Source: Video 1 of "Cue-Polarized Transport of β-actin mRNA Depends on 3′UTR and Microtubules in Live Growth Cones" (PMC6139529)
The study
The authors put fluorescently tagged β-actin mRNA into Xenopus laevis retinal ganglion cells, film it live in axons and growth cones, and test how the guidance cue Netrin-1, the mRNA's 3′UTR and the cytoskeleton affect it.

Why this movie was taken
It is part of the basic description of the labelled mRNA; the text mentions no drug or Netrin-1 for it. β-actin mRNA made in vitro with Cy3-UTP was electroporated into embryonic eye primordia (stage 24-27), which were then explanted on poly-L-lysine and fibronectin, where axons grew out. One panel, greyscale: white is Cy3 signal, labelled "Cy3 β-actin mRNA"; no other marker is shown. The frames do not label cell parts; the text says the movie shows axons and growth cones. Spinning-disc confocal, about one frame per second; the printed clock runs from 0 to about 336 s. The scale bar's length is not stated.

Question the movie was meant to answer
How does the labelled mRNA look, where is it found, and does it move, and if so how, in living axons and growth cones?

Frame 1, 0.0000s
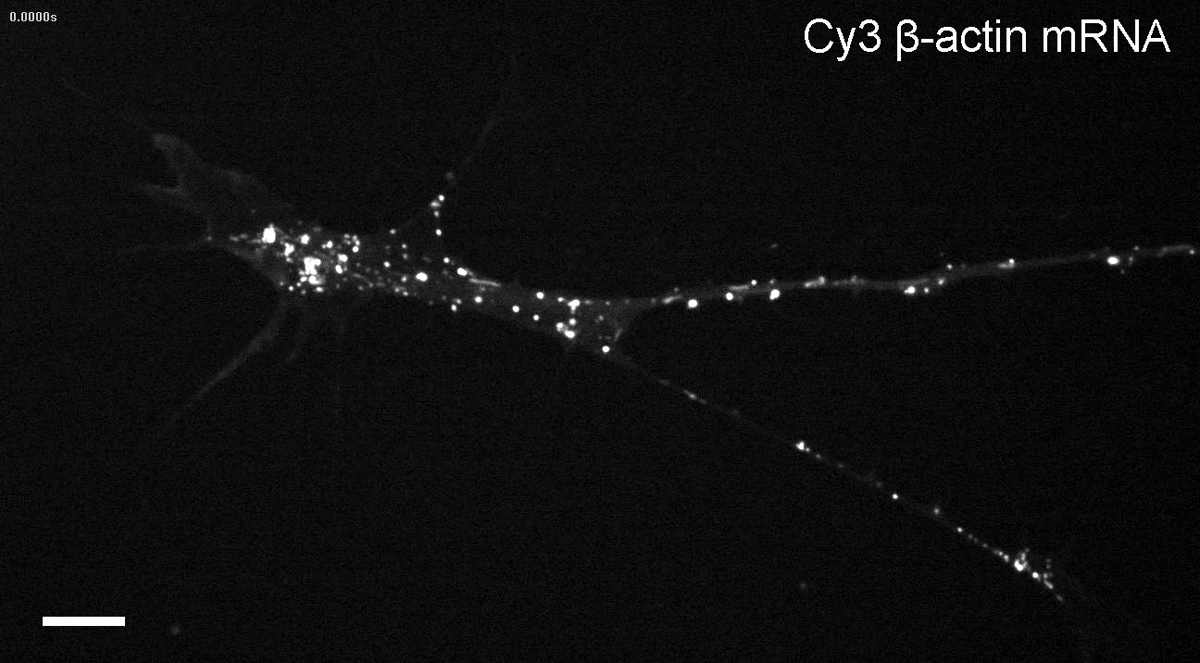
A retinal ganglion cell axon grows by steering its growth cone, an actin-rich fan with filopodia fed by a microtubule-filled shaft. In neurons generally, β-actin mRNA is packaged with RNA-binding proteins such as Vg1RBP/ZBP1 into granules, carried by motors along microtubules, and translated locally so that cues can build new actin far from the soma. The movie asks whether the introduced Cy3 transcripts form such granules, where they sit and how they move.

At the start, the mRNA is already far out in the axon and is mostly packaged: discrete puncta stand out over a faint diffuse signal. They crowd the probable central domain of the growth cone, where microtubules usually end, while the thin veil and most filopodia beyond it hold few or none. One side protrusion carries several. Puncta of very different brightness suggest varying RNA copy number or clustered granules, although Cy3 alone cannot exclude degraded RNA or RNA held in endosomes. Granules also line the thicker shaft and a thinner process, probably a branch or a second axon, with a cluster near its far end. A short streak in the wide proximal region may be a granule that ran during the exposure, or an elongated RNA-bearing structure; a single frame cannot decide.

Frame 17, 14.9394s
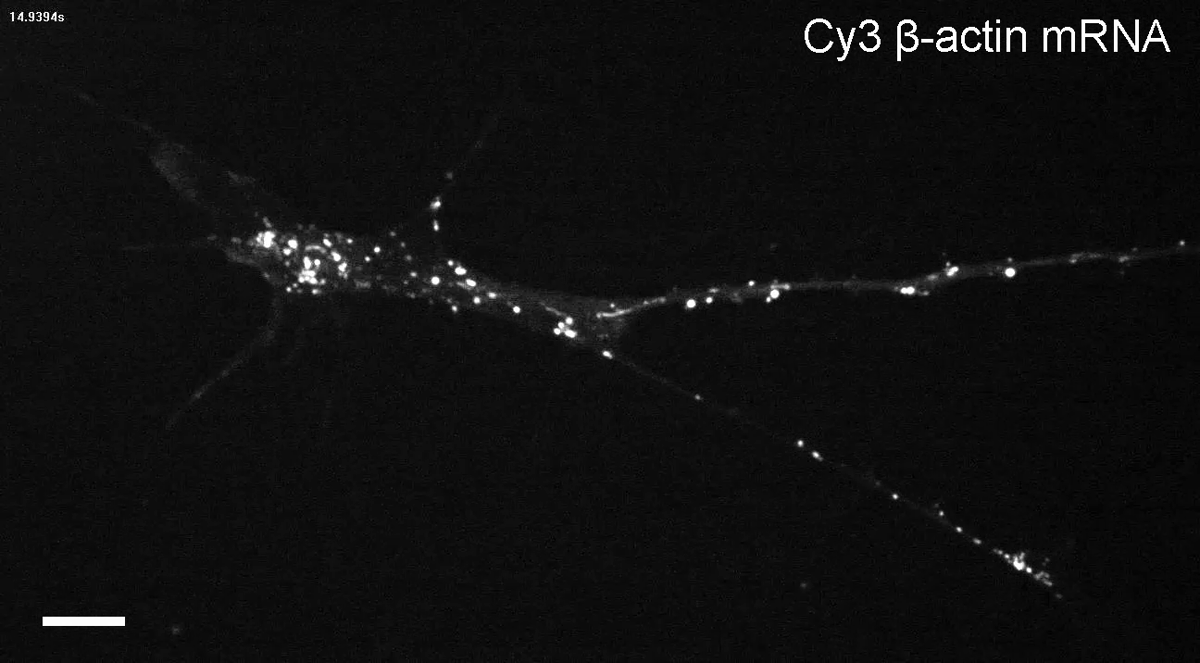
The axon is moving some of its β-actin mRNA quickly while holding most of it in place. In the shaft, a bright granule runs toward the growth cone for about nine seconds, covers slightly more than a scale-bar length, then reaches a granule that was already there and pauses. A directed run like this points to transport rather than diffusion, probably by a kinesin on axonal microtubules, although no track or motor is labelled.

Fainter, elongated signals come and go within seconds in the shaft and the wide proximal region. Each lies farther toward the growth cone in the next second: one crosses more than one and a half scale-bar lengths of shaft between about 8 and 14 seconds, roughly twice as fast as the bright granule. They are therefore fast granules smeared during exposure, not fixed elongated structures, and their paths may follow bundled microtubules. In other Xenopus retinal axons, brighter RNA granules also move more slowly (PMC6333918).

Meanwhile the clusters in the central domain and near the junction largely hold their positions, perhaps docked or tethered. Granules in the side protrusion and second process shift only slightly. The leading veil changes outline but still holds few puncta.

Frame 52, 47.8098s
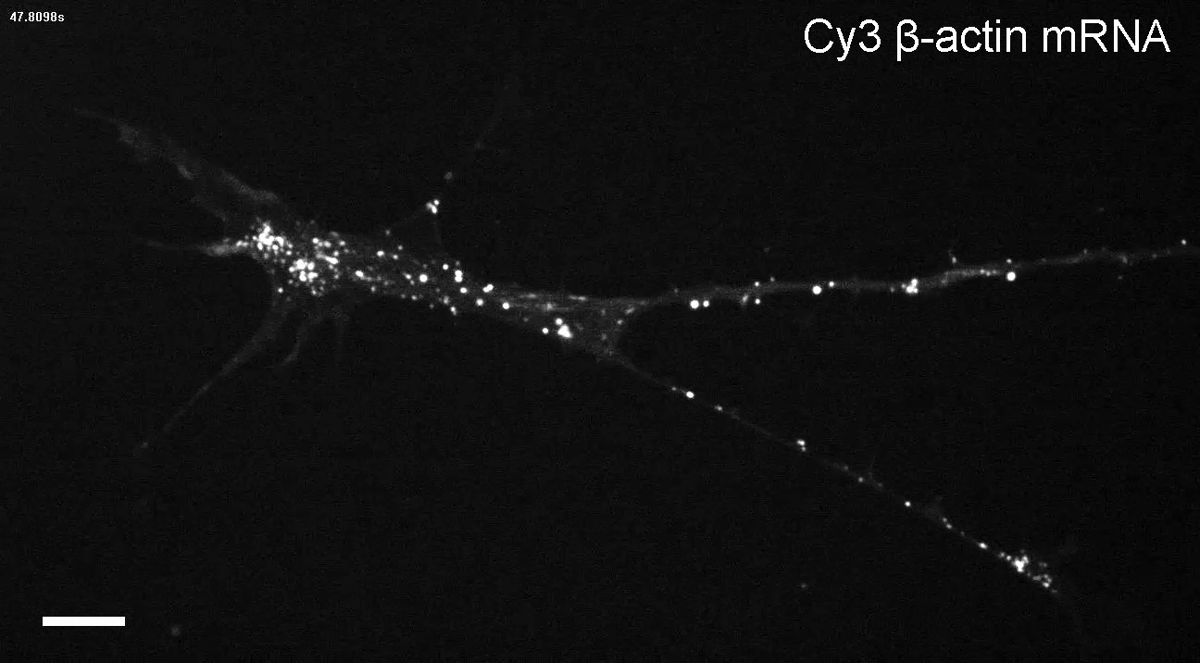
The neuron is moving β-actin mRNA in both directions along its shaft, and outward into its thin process. A granule at the junction enters the thin process and travels away from it, covering about a scale-bar length in roughly 20 seconds before halting beside a granule already there. Farther out, a run that begins near 21 seconds passes held granules toward the distal cluster, about two scale-bar lengths by 38 seconds; where it meets a held granule, one may stop and the other go on. From about 43 seconds a faint, faster granule leaves the junction along the same process, so several granules are feeding the process.

In the shaft, bright granules move the opposite way, away from the growth cone, in short steps separated by pauses. Such stop-and-go runs fit motors engaging and releasing on microtubules, perhaps kinesin outward and dynein backward. Fine parallel streaks lie along the wide proximal region, as expected if fast granules follow bundled tracks.

In the side protrusion, a lower granule moves outward to join the others. The central clusters persist. The extra faint puncta and clearer filopodia probably owe much to a focus shift, so they are weak evidence for mRNA arrival or outgrowth. The veil still holds few granules.

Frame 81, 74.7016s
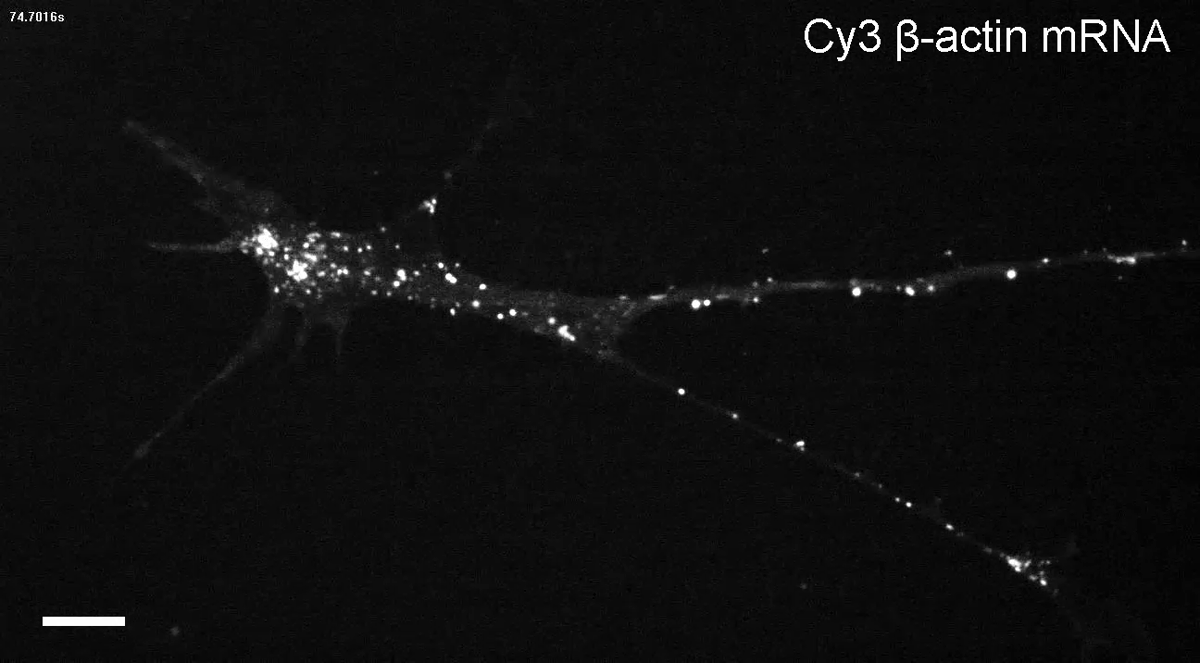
The axon keeps shuttling β-actin mRNA in short, interrupted runs while most granules stay put, and fainter granules run past them. In the shaft, a bright granule holds nearly still for about 14 seconds, then shifts away from the growth cone and pauses again, covering roughly half a scale-bar length in all. This supports backward stop-and-go transport, perhaps by dynein, although brief tethering could also explain the pauses. Between about 59 and 68 seconds a streaked granule runs the other way past this stretch, some two and a half scale-bar lengths toward the growth cone, so both directions share the shaft at the same time.

In the thin process, the granule that had halted creeps slightly back toward the junction. A faint granule already under way runs outward past it for over two scale-bar lengths by 58 seconds, and another halts about half a scale-bar length beyond it by 51 seconds. Held and moving RNA therefore share this process too, while the distal cluster persists.

In the wide region, the fine streaks fade, though a small focus change could contribute. Within the central domain, granules jostle and the front cluster becomes more compact, so retention there is loose rather than rigid.

The leading veil's tip pulls back early in the interval and then holds, probably through actin remodelling, and it remains nearly free of granules.

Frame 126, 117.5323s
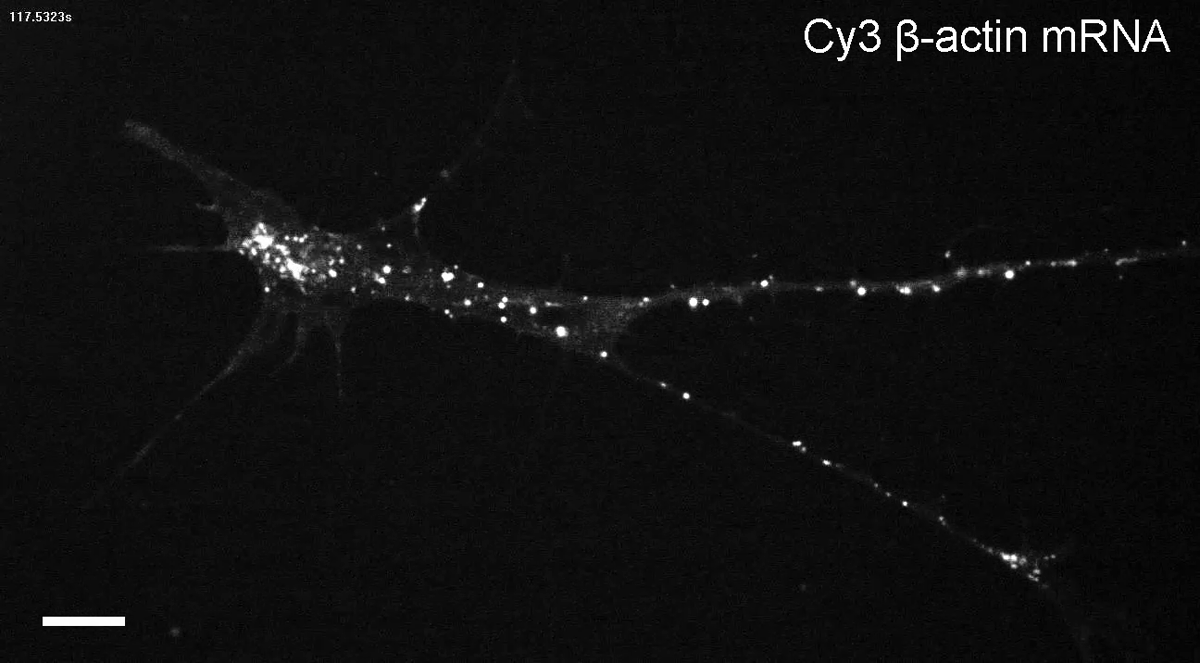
The neuron now feeds its thin process directly from the shaft. At about 97 seconds a streaked granule coming along the shaft rounds the inner rim of the web at the branch point, enters the thin process by 101 seconds and runs outward for nearly three scale-bar lengths, passing held granules and a stationary pair. A turn made at speed fits a kinesin on microtubules that bend from shaft into branch, though neither is labelled. In other Xenopus retinal axons, RNA granules also invade persistent branches (PMC5563073). Between about 77 and 90 seconds another granule in this process runs the opposite way, past a held one, for about 1.3 scale-bar lengths toward the junction, probably by dynein.

In the shaft, a granule runs toward the growth cone for about one scale-bar length and halts. From the same place, a fainter one steps backward after about 111 seconds. At the junction, a granule leaves the held cluster and moves about half a scale-bar length to the mouth of the thin process, so clusters can release RNA.

The central domain keeps its dense, jostling pool. A granule behind it advances about half a scale-bar length between 96 and 104 seconds and stays at the pool's rear edge, a plausible arrival. Beneath the pool, a slender filopodium lengthens midway through the interval without visible granules; diffuse RNA or protein made nearby could still contribute.

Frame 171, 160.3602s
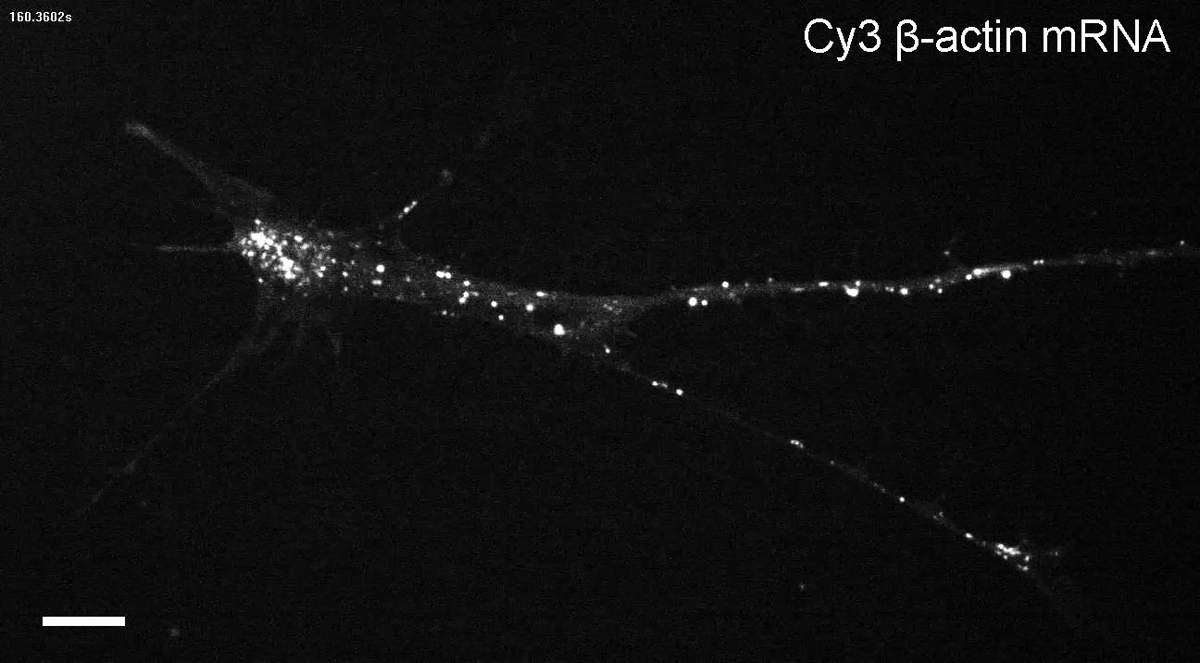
The neuron carries β-actin mRNA toward the far end of its thin process in runs broken by pauses. The granule that came from the shaft continues outward beyond the stationary pair, slows, pauses from about 138 to 148 seconds, then resumes, covering about two scale-bar lengths before stopping near the distal cluster. Run, pause and run in one direction fit a motor that releases and re-engages. From about 130 seconds a second granule leaves the mouth of the process, moves half a scale-bar length out and holds.

In the shaft, a granule moves about half a scale-bar length toward the growth cone within roughly 14 seconds, mostly in the first half, then stays put. A fainter one finishes a backward run of about 0.7 scale-bar length by 121 seconds. Streaks cross the wide proximal region repeatedly, and several follow one edge from about 131 seconds, suggesting a shared route, probably bundled microtubules. Near the end, new runners enter from the soma side.

The side protrusion straightens after about 139 seconds, and its bent cluster becomes a row of puncta. The granules may be carried passively as the protrusion's actin or adhesions shift.

The central pool remains retained, its puncta still jostling. The slender filopodium beneath it appears shorter late on, although it is faint, while the leading veil largely holds and stays nearly granule-free.

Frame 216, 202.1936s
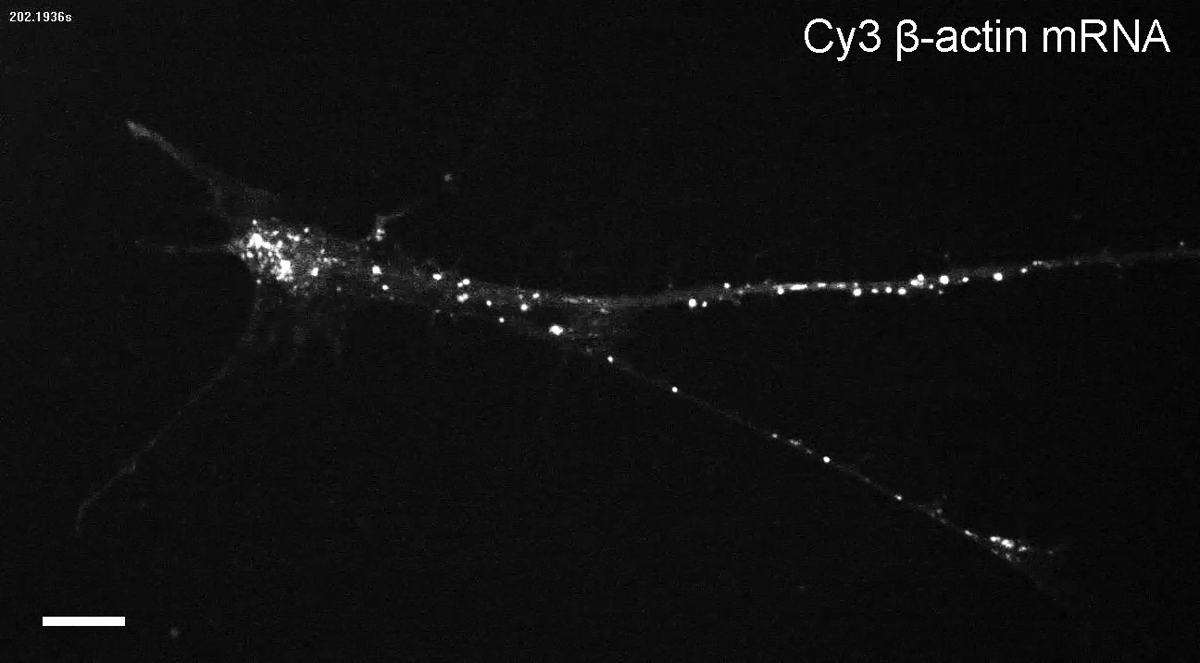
The axon keeps sending β-actin mRNA toward the growth cone in long runs, and the branch point divides the stream. In the shaft, a bright streaked granule enters from the soma side at about 190 seconds and covers over two scale-bar lengths in eight seconds, then slows and halts mid-shaft, where more granules now line up. Another, starting there, runs on toward the junction. They pass bright granules that barely move, so held and moving mRNA share the same stretch, probably because only some granules engage motors.

Two earlier runners take different routes: one continues into the wide region at about 172 to 180 seconds, while the next rounds the web's rim at 181 to 184 seconds, passes the granule held at the mouth of the thin process and runs outward, about three scale-bar lengths in 17 seconds, overtaking a stationary pair. This speed and turn suggest kinesin on microtubules shared by shaft and branch.

In the side protrusion, the puncta slide about a third of a scale-bar length toward the base, mostly between 166 and 172 seconds, while the protrusion is still straight and a spot farther out stays put. Only after about 188 seconds does it bend and shorten. Retrograde actin flow or a released attachment could move them; a motor is not excluded. The central pool persists, and its dimmer edge may reflect focus rather than mRNA loss.

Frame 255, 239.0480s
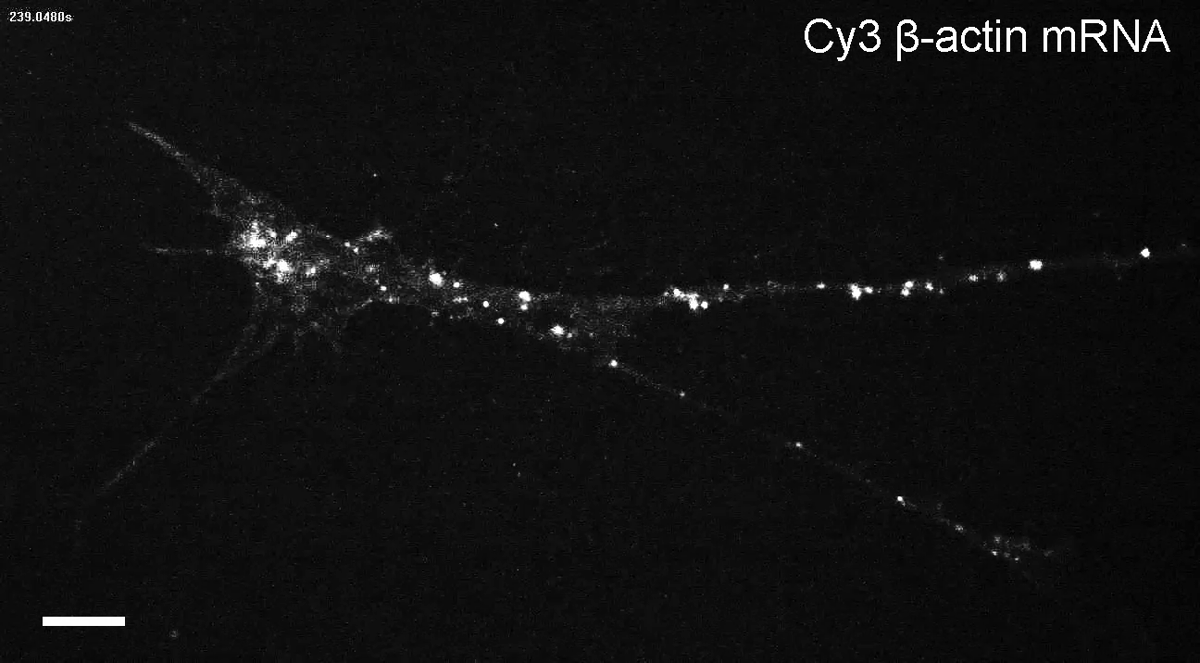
The axon keeps importing β-actin mRNA from the soma side, and several new granules stop partway. In the shaft, a bright signal divides at about 218 seconds: one granule stays near the soma, while a streaked one runs more than a scale-bar length toward the growth cone and halts by 223 seconds. Other streaks pass mid-shaft and the junction; one crosses the wide region and joins a held group there by about 237 seconds, while extra signal joins the group at the shaft's mouth. Stopping may reflect motor release or tethering.

Not all runs stop short. Between about 215 and 222 seconds two faint streaks cross the front half of the wide region and vanish at the central pool's rear edge, so mRNA probably reaches the pool.

In the thin process, a bright granule creeps outward until about 223 seconds, then speeds up to a stationary granule by 228, about one scale-bar length overall. The signal then continues beyond it for roughly another 0.8 scale-bar length, so the granule passed or another was released.

The side protrusion keeps its puncta at its base; its faint outer part fades and returns with focus, so this is no evidence of bending. The central pool persists. Its coarser puncta and the dimmer distal cluster appear only at the very end and probably reflect image quality or focus rather than granule fusion or RNA loss.

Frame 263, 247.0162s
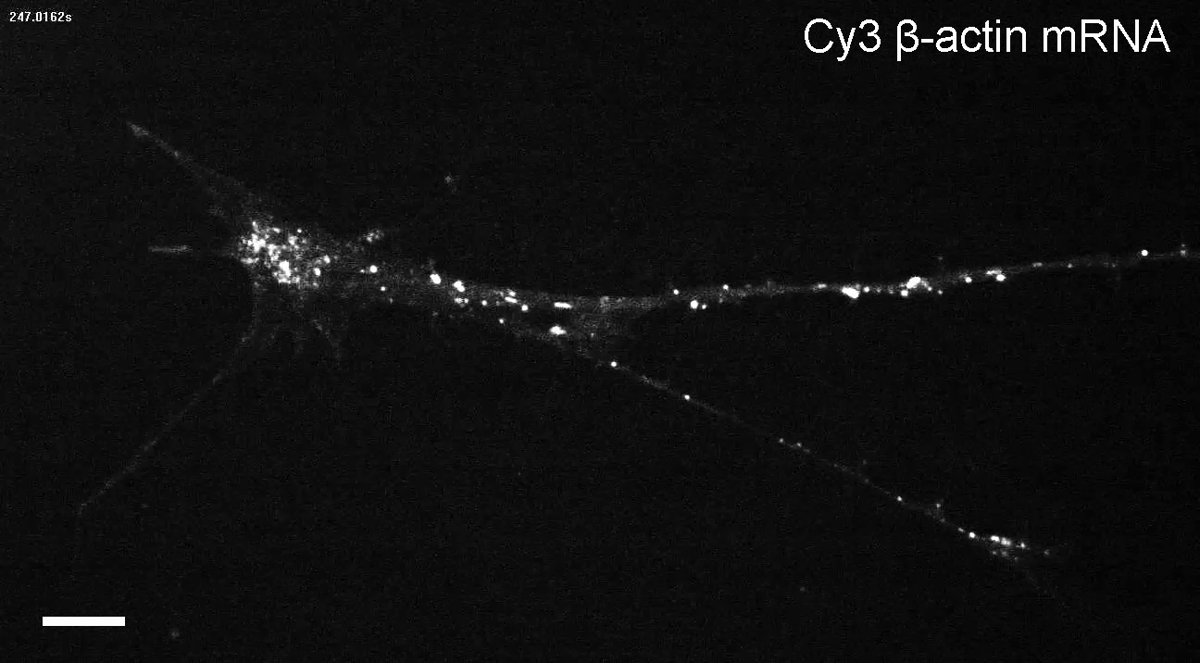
The axon empties part of a held mRNA group and sends granules on toward the growth cone. The group at the shaft's mouth thins within about three seconds, while a bright granule and several streaks appear in the neighbouring wide region, so stopping there was temporary for some granules. That granule barely moves for two seconds, then runs as a streak for roughly half a scale-bar length toward the growth cone. This abrupt switch fits motors re-engaging on microtubules, probably kinesin, better than diffusion.

Farther toward the soma, a streaked signal, perhaps released from the bright granule there, covers over half a scale-bar length between 242 and 246 seconds. It slows and joins a group already in place, so new arrivals stop where others are held, perhaps at shared tethering sites.

The central puncta sharpen again and the distal cluster brightens, supporting the earlier view that their change was optical. The central pool persists, with no clear arrival there.

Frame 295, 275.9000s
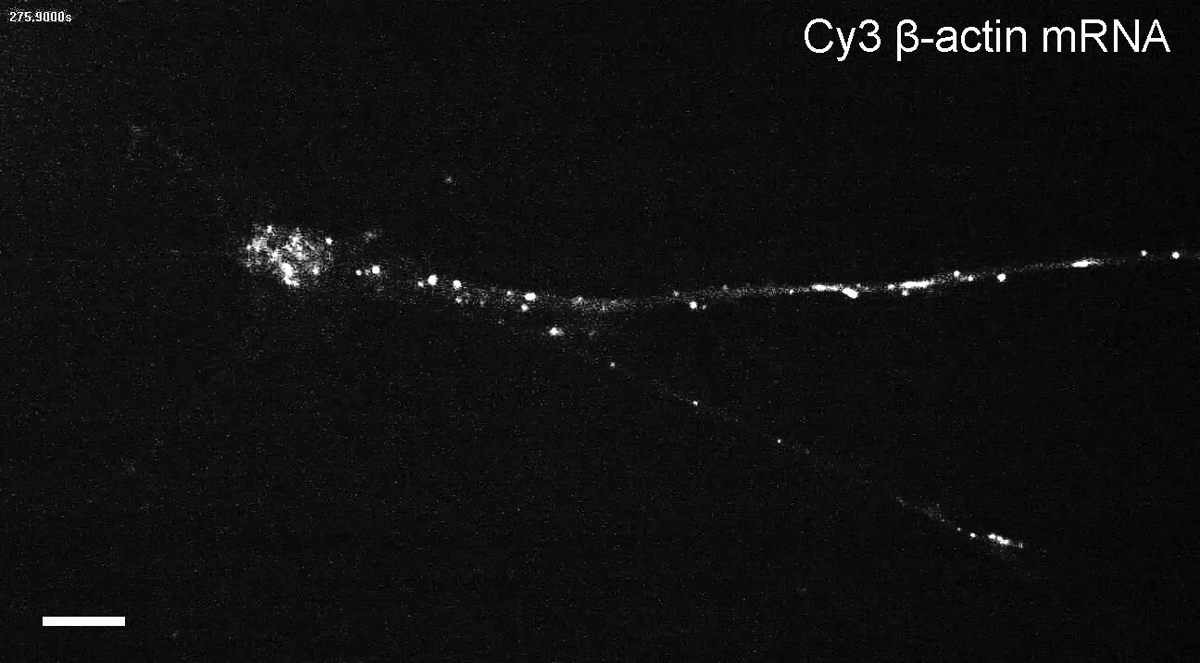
The axon delivers more β-actin mRNA to the growth cone's central pool. At about 255 to 257 seconds two granules leave a held group in the wide region as streaks. One runs roughly 1.2 scale-bar lengths in ten seconds, slowing as it goes, to the pool's rear edge, where a bright punctum then stays for ten seconds; the other stops short of it. Runners from the shaft had reached this group just before, so they may have passed through it or set held granules free. Slowing and stopping at the edge fit capture where microtubules spread out, though neither tracks nor tethers are labelled.

Behind them, a streaked signal runs from the shaft's mouth through the junction. It is probably the bright granule that sits in the wide region by 271 seconds and holds: about two scale-bar lengths in ten seconds, consistent with kinesin. Nearer the soma, another streak advances toward the growth cone, so supply continues.

In the thin process, granules mostly hold, with one creeping outward. The veil and filopodia persist until 271 seconds; their loss in the dimmer, noisier last frame is probably optical, not retraction.

